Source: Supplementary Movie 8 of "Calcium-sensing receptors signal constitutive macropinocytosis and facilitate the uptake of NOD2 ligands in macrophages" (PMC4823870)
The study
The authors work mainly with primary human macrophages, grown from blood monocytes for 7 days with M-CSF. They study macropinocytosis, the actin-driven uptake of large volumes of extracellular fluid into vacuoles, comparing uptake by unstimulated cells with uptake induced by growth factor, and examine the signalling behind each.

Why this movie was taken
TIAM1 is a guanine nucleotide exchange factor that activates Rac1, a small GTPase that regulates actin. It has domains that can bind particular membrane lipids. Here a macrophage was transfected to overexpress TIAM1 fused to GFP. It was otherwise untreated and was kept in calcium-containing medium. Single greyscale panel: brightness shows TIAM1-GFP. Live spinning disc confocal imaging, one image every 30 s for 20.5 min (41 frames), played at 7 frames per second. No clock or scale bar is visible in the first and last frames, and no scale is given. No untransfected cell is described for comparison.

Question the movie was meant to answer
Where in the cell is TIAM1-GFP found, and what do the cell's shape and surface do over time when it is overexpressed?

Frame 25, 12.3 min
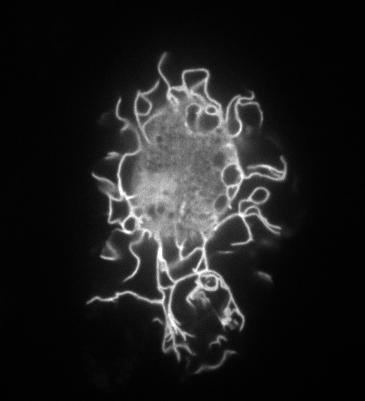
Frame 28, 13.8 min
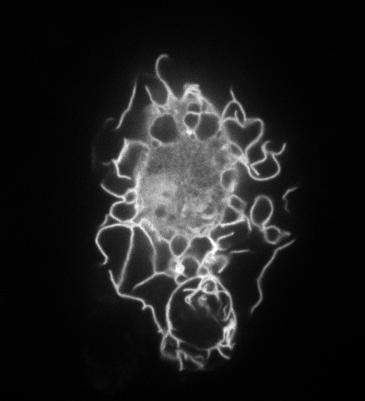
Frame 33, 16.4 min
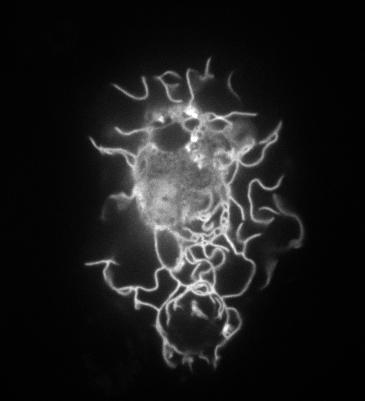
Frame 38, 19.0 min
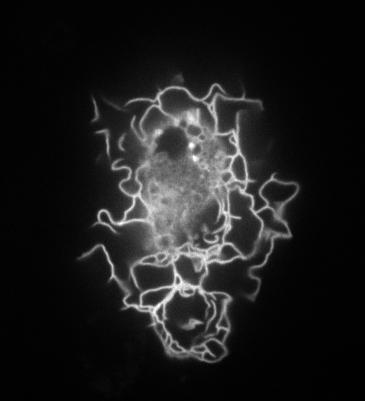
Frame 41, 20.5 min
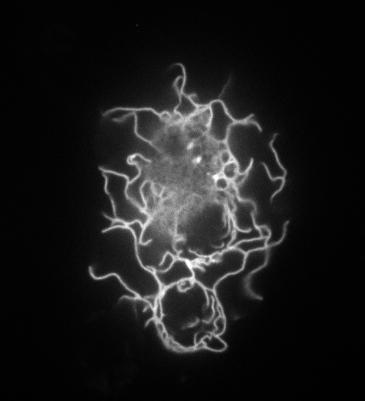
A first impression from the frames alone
A second tangle-and-hollow develops, resembling the original tangle and giant loop. Frames: TIAM1-GFP-rich streaks appear over the body edge at 12.8-13.3 min, become short hooked folds by 15.4-16.4 min, then a dark space opens behind them from 17.4 min and widens into a hollow at 20.5 min, bounded outwardly by folds with hooks projecting inward. The first frame showed the same combination: a dense tangle beside a large fold-bounded space with folds hanging into it. Inference: the giant loop may be a late stage of a repeatable cycle (crowded folds, body withdrawal, enclosed hollow) rather than a one-off oddity, which would explain how enclosures far larger than a typical macropinosome arise. The hollow could instead be a deep dorsal cup or a thin part of the body leaving the plane.

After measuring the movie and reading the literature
Folds gather, then a gap opens behind them
In the one macrophage filmed making extra TIAM1, membrane folds gathered at one edge of the cell and a dark gap then opened between them and the cell body, but this happened once on film and does not show a repeating cycle that makes giant loops.

What the cycle idea needs cannot mostly be tested: this is one cell, one optical plane, no membrane dye. What could be tested came out weak or mixed.

Seen: in 1 of 1 TIAM1-GFP macrophage, and once, membrane folds gathered over the lower right body edge from frame 26, formed hooks by frames 30-34, and a dark space then opened between them and the body. Fold density peaked at frame 33 and fell as the hollow grew from 149 px at frame 36 to 1177 px at frame 41. It is not bleaching, saturation, repeated frames or rigid drift.

Inferred: this is most likely a trough between tall ruffles and a sloping flank that receded or left the plane. The hollow's body-side edge is 6.5-11.5 px wide, against 2.5-4 px for in-plane vacuoles and a compartment, and a separate vacuole blurred from 2.5 to 8 px over frames 28-39. The paper's side view of an untreated cell shows such troughs. Against this, the body retreated only on the hollow's side, line sharpness stayed constant, and a soft edge or missing rim is not specific. A real open cup is the main rival, and these data do not separate the two.

The proposed cycle is not supported. None of one late hollow became a free loop, and the giant loop was complete in frame 1, so its origin was not filmed. The likeness is partial: the loop lay outside its tangle, the new hollow lies inside. A test around the whole cell edge went partly in the cycle's favour: folds led enclosed spaces by 3-4 min, r = 0.11-0.13, above a rotated null. Without the reported event this fell to 0.03-0.04, inside the null, surviving only at one looser setting, and sector onsets showed no enrichment in prior folds. One bright cluster gave no large hollow, and one right-flank space became a network of small compartments, the reverse order, though it too had followed some folds. In Movies 4 and 6, tangles persisted without opening hollows, but without TIAM1.

The source paper uses the movie only to show membrane localisation and ruffling; no passage or figure seen describes the hollow. The nearest paper opened shows that sustained Rac1 activity gives macrophages ruffles over unclosed pockets; others show ruffles folding into cups and crowded ruffles making many enclosures. What remains new is a single filmed sequence, of low interest without volumes from more cells.

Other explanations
1. Real open cup or unclosed macropinocytic pocket indenting the body (about 25%). For: local retreat, fold-bounded, widening. Against: soft body-side edge, no closed wall. A shallow cup with a sloping floor would look the same; the two differ in degree.

2. Repeatable cycle tangle -> body withdrawal -> giant loop (about 8%). Needs: (a) tangles precede hollows; (b) hollows become loops; (c) several cells. (b) 0 of 1: the late hollow is still attached at the last frame, and the giant loop is complete in frame 1, so its origin is unfilmed. (c) cannot be run. (a) I ran a sector-by-time test. It gave weak evidence FOR: fold density led enclosed area by 6-8 frames (3-4 min), r = 0.11-0.13, above the rotated null, and folds did not lag. Without the reported event r fell to 0.03-0.04, inside the null, at the main threshold; it stayed above the null only at one looser setting (r = 0.16, lag 8). Sector onsets (21, many overlapping) had median prior-fold percentile 0.65 against 0.73 for random positions, so no enrichment. Individual cases: the bright right-shoulder cluster (frames 6-14) gave no large hollow, and a right-flank space at frames 5-7 turned into a network of small compartments by frames 9-12, the reverse order. That space itself followed a moderate fold cluster (0.41 at frame 1), so it is not a tangle-free case.

3. Whole-stage focus or rigid drift alone (about 7%). Against: checks. Neighbouring granules lost some contrast (0.93 to 0.78), so a small change is possible.

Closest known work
Nearest: PMC8203412 (opened at passages). Sustained photo-activated Rac1 in RAW264 macrophages gives ruffles with many unclosed pockets beneath; about 70% vanish without closing after the light is off. Same: excess Rac activation (here expected from TIAM1, not measured) with ruffles and fluid spaces that may stay open. Differs: no TIAM1, no fold crowding followed by local retreat of the body.
PMC8042924 (opened at passages): large dorsal PA-Rac1 ruffles; switching Rac1 off gives buckling, folding and cups. Same: folds enclosing space. Differs: acute Rac1 switching, in 3D.
PMC8355319 (opened at passages): about 88% of macropinosomes form when ruffles collide with nearby membrane; crowded ruffle areas make many. Same: crowding yields enclosures of varied size. Differs: no TIAM1, no body retreat.
Left as new: one filmed sequence in a TIAM1-GFP macrophage, folds crowding at the body edge, then a large fold-walled gap on their body side. Not found in 7 searches.

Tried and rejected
Bleaching as cause: rejected, the body beside it barely dims. Whole-field defocus: no trend in line sharpness, though this cannot test local height. Neighbouring granules as focus reference: inconclusive. My earlier argument that the body shrank overall: withdrawn, left and right radii are steady; the top edge reading is confounded by a vacuole. My earlier claim that vacuoles have a bright wall all round: withdrawn, only edge width separates them. First edge-width run had vacuole centres at the search limit and is discarded; repeated in a check. The frame-23 enclosure as a counterexample: dropped, fold clusters lay beside it (0.43-0.48) and its centre is ill-defined. Ring-site fold density: flat, 0.20-0.31.

